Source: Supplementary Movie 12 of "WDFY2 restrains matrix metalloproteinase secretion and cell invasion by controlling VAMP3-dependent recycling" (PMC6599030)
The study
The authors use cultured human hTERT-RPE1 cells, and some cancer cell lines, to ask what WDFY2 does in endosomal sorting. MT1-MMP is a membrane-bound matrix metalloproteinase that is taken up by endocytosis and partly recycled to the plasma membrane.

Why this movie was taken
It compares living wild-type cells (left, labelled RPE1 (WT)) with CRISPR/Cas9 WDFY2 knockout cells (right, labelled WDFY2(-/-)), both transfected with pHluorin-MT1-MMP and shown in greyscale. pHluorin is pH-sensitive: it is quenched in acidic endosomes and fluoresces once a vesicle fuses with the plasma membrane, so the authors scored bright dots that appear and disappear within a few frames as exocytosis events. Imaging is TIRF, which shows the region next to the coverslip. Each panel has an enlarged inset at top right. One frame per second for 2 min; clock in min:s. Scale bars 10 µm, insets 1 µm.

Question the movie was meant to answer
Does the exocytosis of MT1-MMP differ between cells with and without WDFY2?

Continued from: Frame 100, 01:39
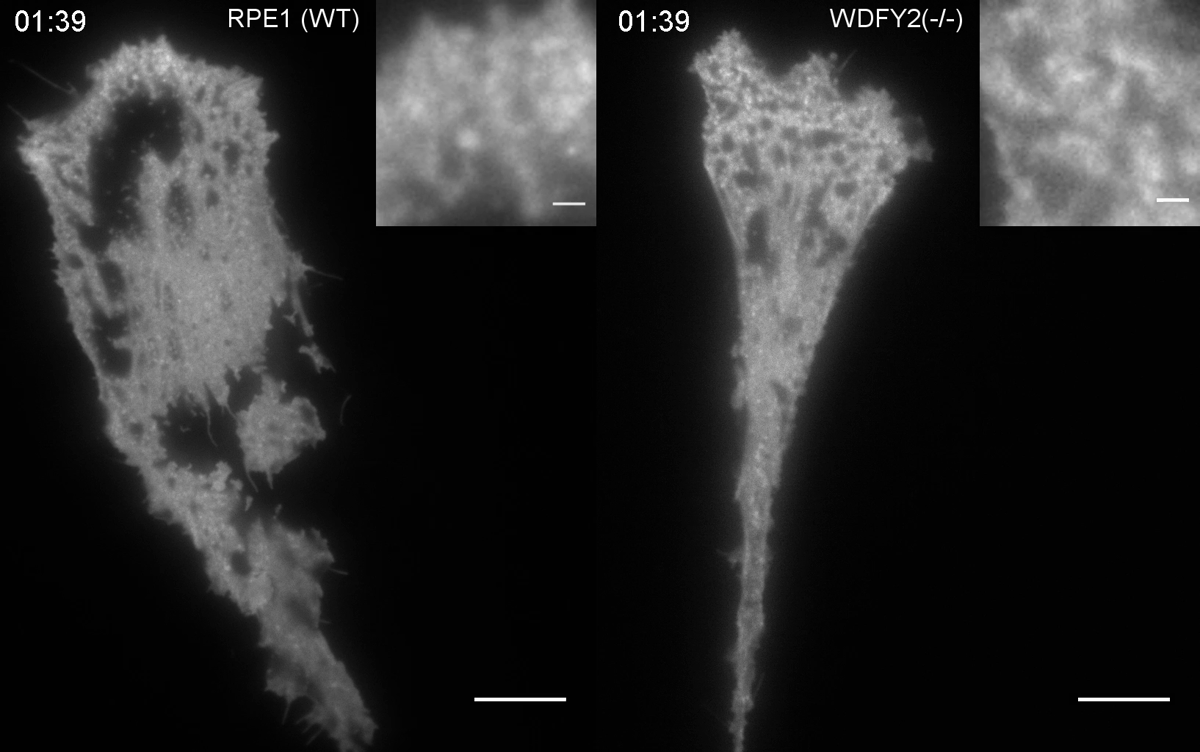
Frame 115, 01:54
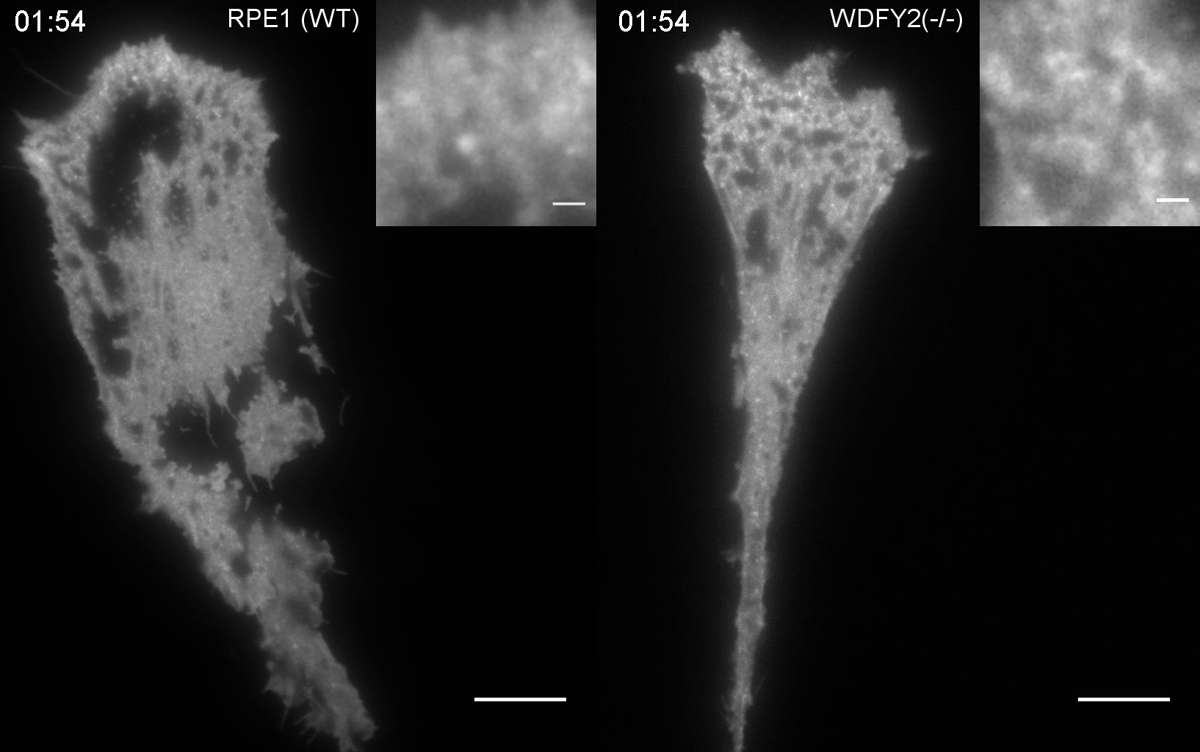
The knockout cell holds, then begins to give back, the protrusion at the corner of its broad end. The lobe still creeps outward by about 0.3 µm until roughly 01:47 and the dim sheet beside it lasts until about 01:48. Then both decline: the sheet has almost gone by 01:54, and the lobe shortens and narrows to a pointed stub. A lamellipodium that fails to form firm adhesions typically lifts as a ruffle or is pulled back by actin flow, and either could cause this loss of surface MT1-MMP signal without endocytosis. At the opposite corner, a small tip extends by about 01:52, so edge activity continues elsewhere.

In the knockout inset, part of a ridge brightens around 01:52 and softens by 01:54. It was already lit and the mesh is reshaping around it, so delivery is only a weak possibility.

The wild-type cell keeps its compact spot in front of the large gap, more than 30 seconds after it became distinct, which further favours a cluster or coated structure. The older spot on the gap's front rim, there since 00:13, has been losing contrast and is now faint, a slow loss that fits dispersal, uptake or a height change. A weak one-second dot behind the gap at 01:51 is the best new wild-type candidate. Relative delivery remains unresolved.

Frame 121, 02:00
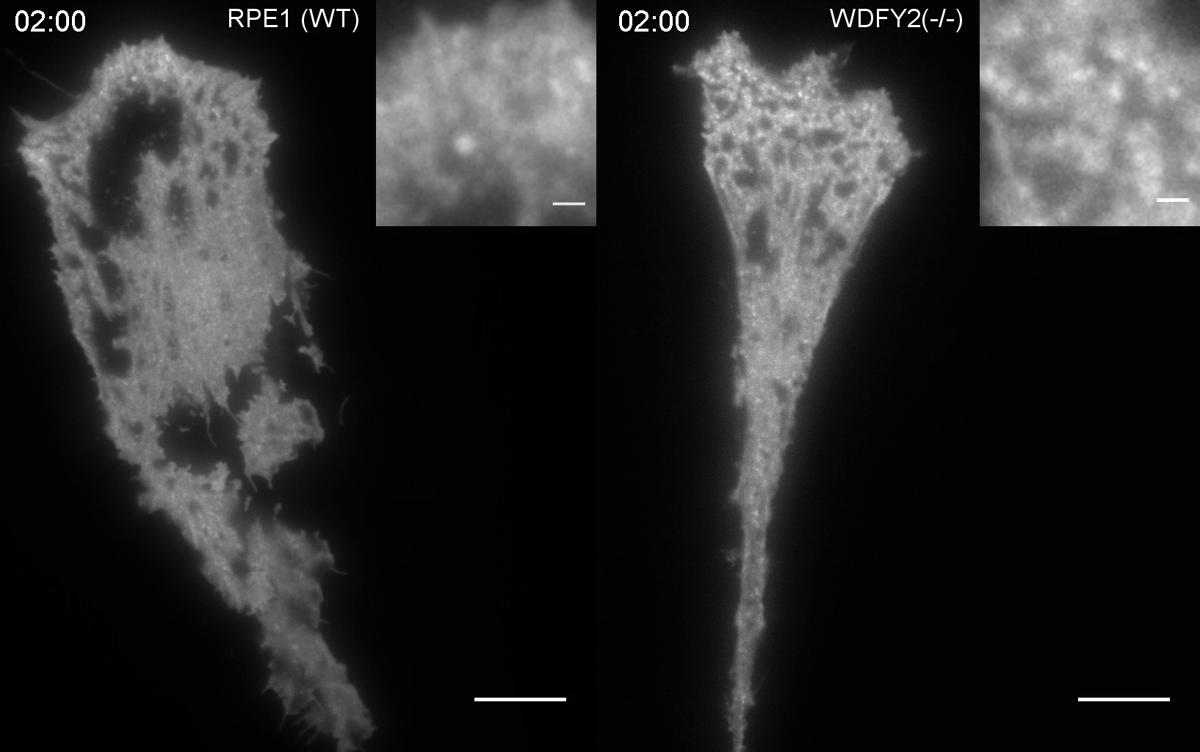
The wild-type cell gives one last, clear MT1-MMP delivery candidate: at 01:57, where the body leads into the tail, a dot rises almost 30% above its surroundings and is gone a second later, as a pore opening and rapid spreading would give. The spot in front of the large gap behaves oppositely. It has lasted about 40 seconds since 01:20 and is still strong, so a cluster or coated structure remains the best reading. The cell's front-left corner tip also reaches slightly farther out, probably through local actin-driven protrusion.

The knockout cell keeps reshaping its ventral mesh. At its broad end the side stub shortens further while the tip at the opposite corner lengthens. Over the whole movie the pattern of its broad end has shifted about 0.3 µm forward while the tail stayed put, so this front probably creeps ahead as its edges probe.

Across two minutes, the brief dots that light and fade within a few seconds come to roughly 20 per 1,000 µm² of interior membrane in the wild-type cell and 30 in the knockout. With fewer than 20 in each, that gap is within chance, and the shifting knockout mesh can add false dots. A real comparison needs many cells, normalised to area.

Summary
MT1-MMP cycles between endosomes and the plasma membrane. The pHluorin tag is quenched in acidic carriers and lights up when a fusion pore opens. Both cells start with a large MT1-MMP pool on the ventral membrane and keep it for two minutes. They dim slowly, by about 18% in the wild type and 10% in the knockout, as bleaching would do, with no sign of wholesale uptake or detachment.

Against this background both cells deliver what look like single carriers. Compact dots rise within a second, typically by about a quarter to a third of the local signal, lose more than half of that in the next second and widen as they fade. Clear wild-type cases come at 00:24, 00:31, 00:57 and 01:57, and knockout cases at 01:13 and 01:15. Other wild-type spots last for tens of seconds, as clusters or coated structures would: one on the front rim of the large gap from 00:13 to nearly the end, another in front of that gap from about 01:20 to 02:00.

The edges are active too. A thin wild-type process enters the TIRF field by 00:58, probably by swinging down. The knockout cell extends a corner of its broad end from about 01:25 to 01:47, then withdraws much of it by 02:00.

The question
This pair of cells does not settle whether MT1-MMP exocytosis differs without WDFY2. Counting isolated dots that light and fade within a few seconds gives 19 in about 855 µm² of wild-type interior and 17 in about 554 µm² of knockout interior, or roughly 22 and 31 per 1,000 µm² in two minutes. The knockout density is about 1.4 times higher, but the 95% interval runs from 0.7 to 2.8, and a stricter brightness cutoff brings the ratio close to 1.

The dots themselves look real: none as strong appear outside the cells, and equally brief dark dots are almost absent. The count is less secure in the knockout, where the fine mesh shifts within seconds and can imitate a flash. Whole-cell brightness flickers by several per cent, as at 00:32 and 00:33, so shared gains and losses cannot be scored. Fusions shorter than a second can be missed, and there is one cell per genotype. Blinded scoring across many cells, normalised to cell area, is needed.

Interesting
1. Brief flashes in the wild-type cell recur in the membrane along the left and front-left rim of the large gap (00:05, 00:30, 00:48, 00:57 and 01:28). Carriers may be delivered preferentially there, perhaps along microtubules. I noticed the grouping afterwards, so it is a lead, not a result. Imaging microtubules or a carrier marker such as Rab4 alongside pHluorin-MT1-MMP would test it; in other work MT1-MMP has been found in Rab4 recycling vesicles (PMC10049710).

2. MT1-MMP also concentrates at lasting sites at the front rim of the same gap. Two of them, about 00:20 to 00:40 and 01:20 to 02:00, lie about 0.4 µm apart, and both build up gradually. I am confident of the persistence, but not of the cause. MT1-MMP is taken up in clathrin-coated pits in other cells (PMC10049710), so co-imaging clathrin, with paxillin or cortactin, would test whether these are coated structures or adhesions.

3. The knockout cell's fine mesh rearranges within seconds. Part of this is image focus, as in the cell-wide sharpening at 00:19, and part is probably membrane height, while the broad end's pattern also creeps about 0.3 µm forward with the tail fixed. One cell cannot link this to WDFY2. A pH-insensitive membrane marker imaged alongside MT1-MMP, plus rescue with WDFY2, would separate height from protein density.

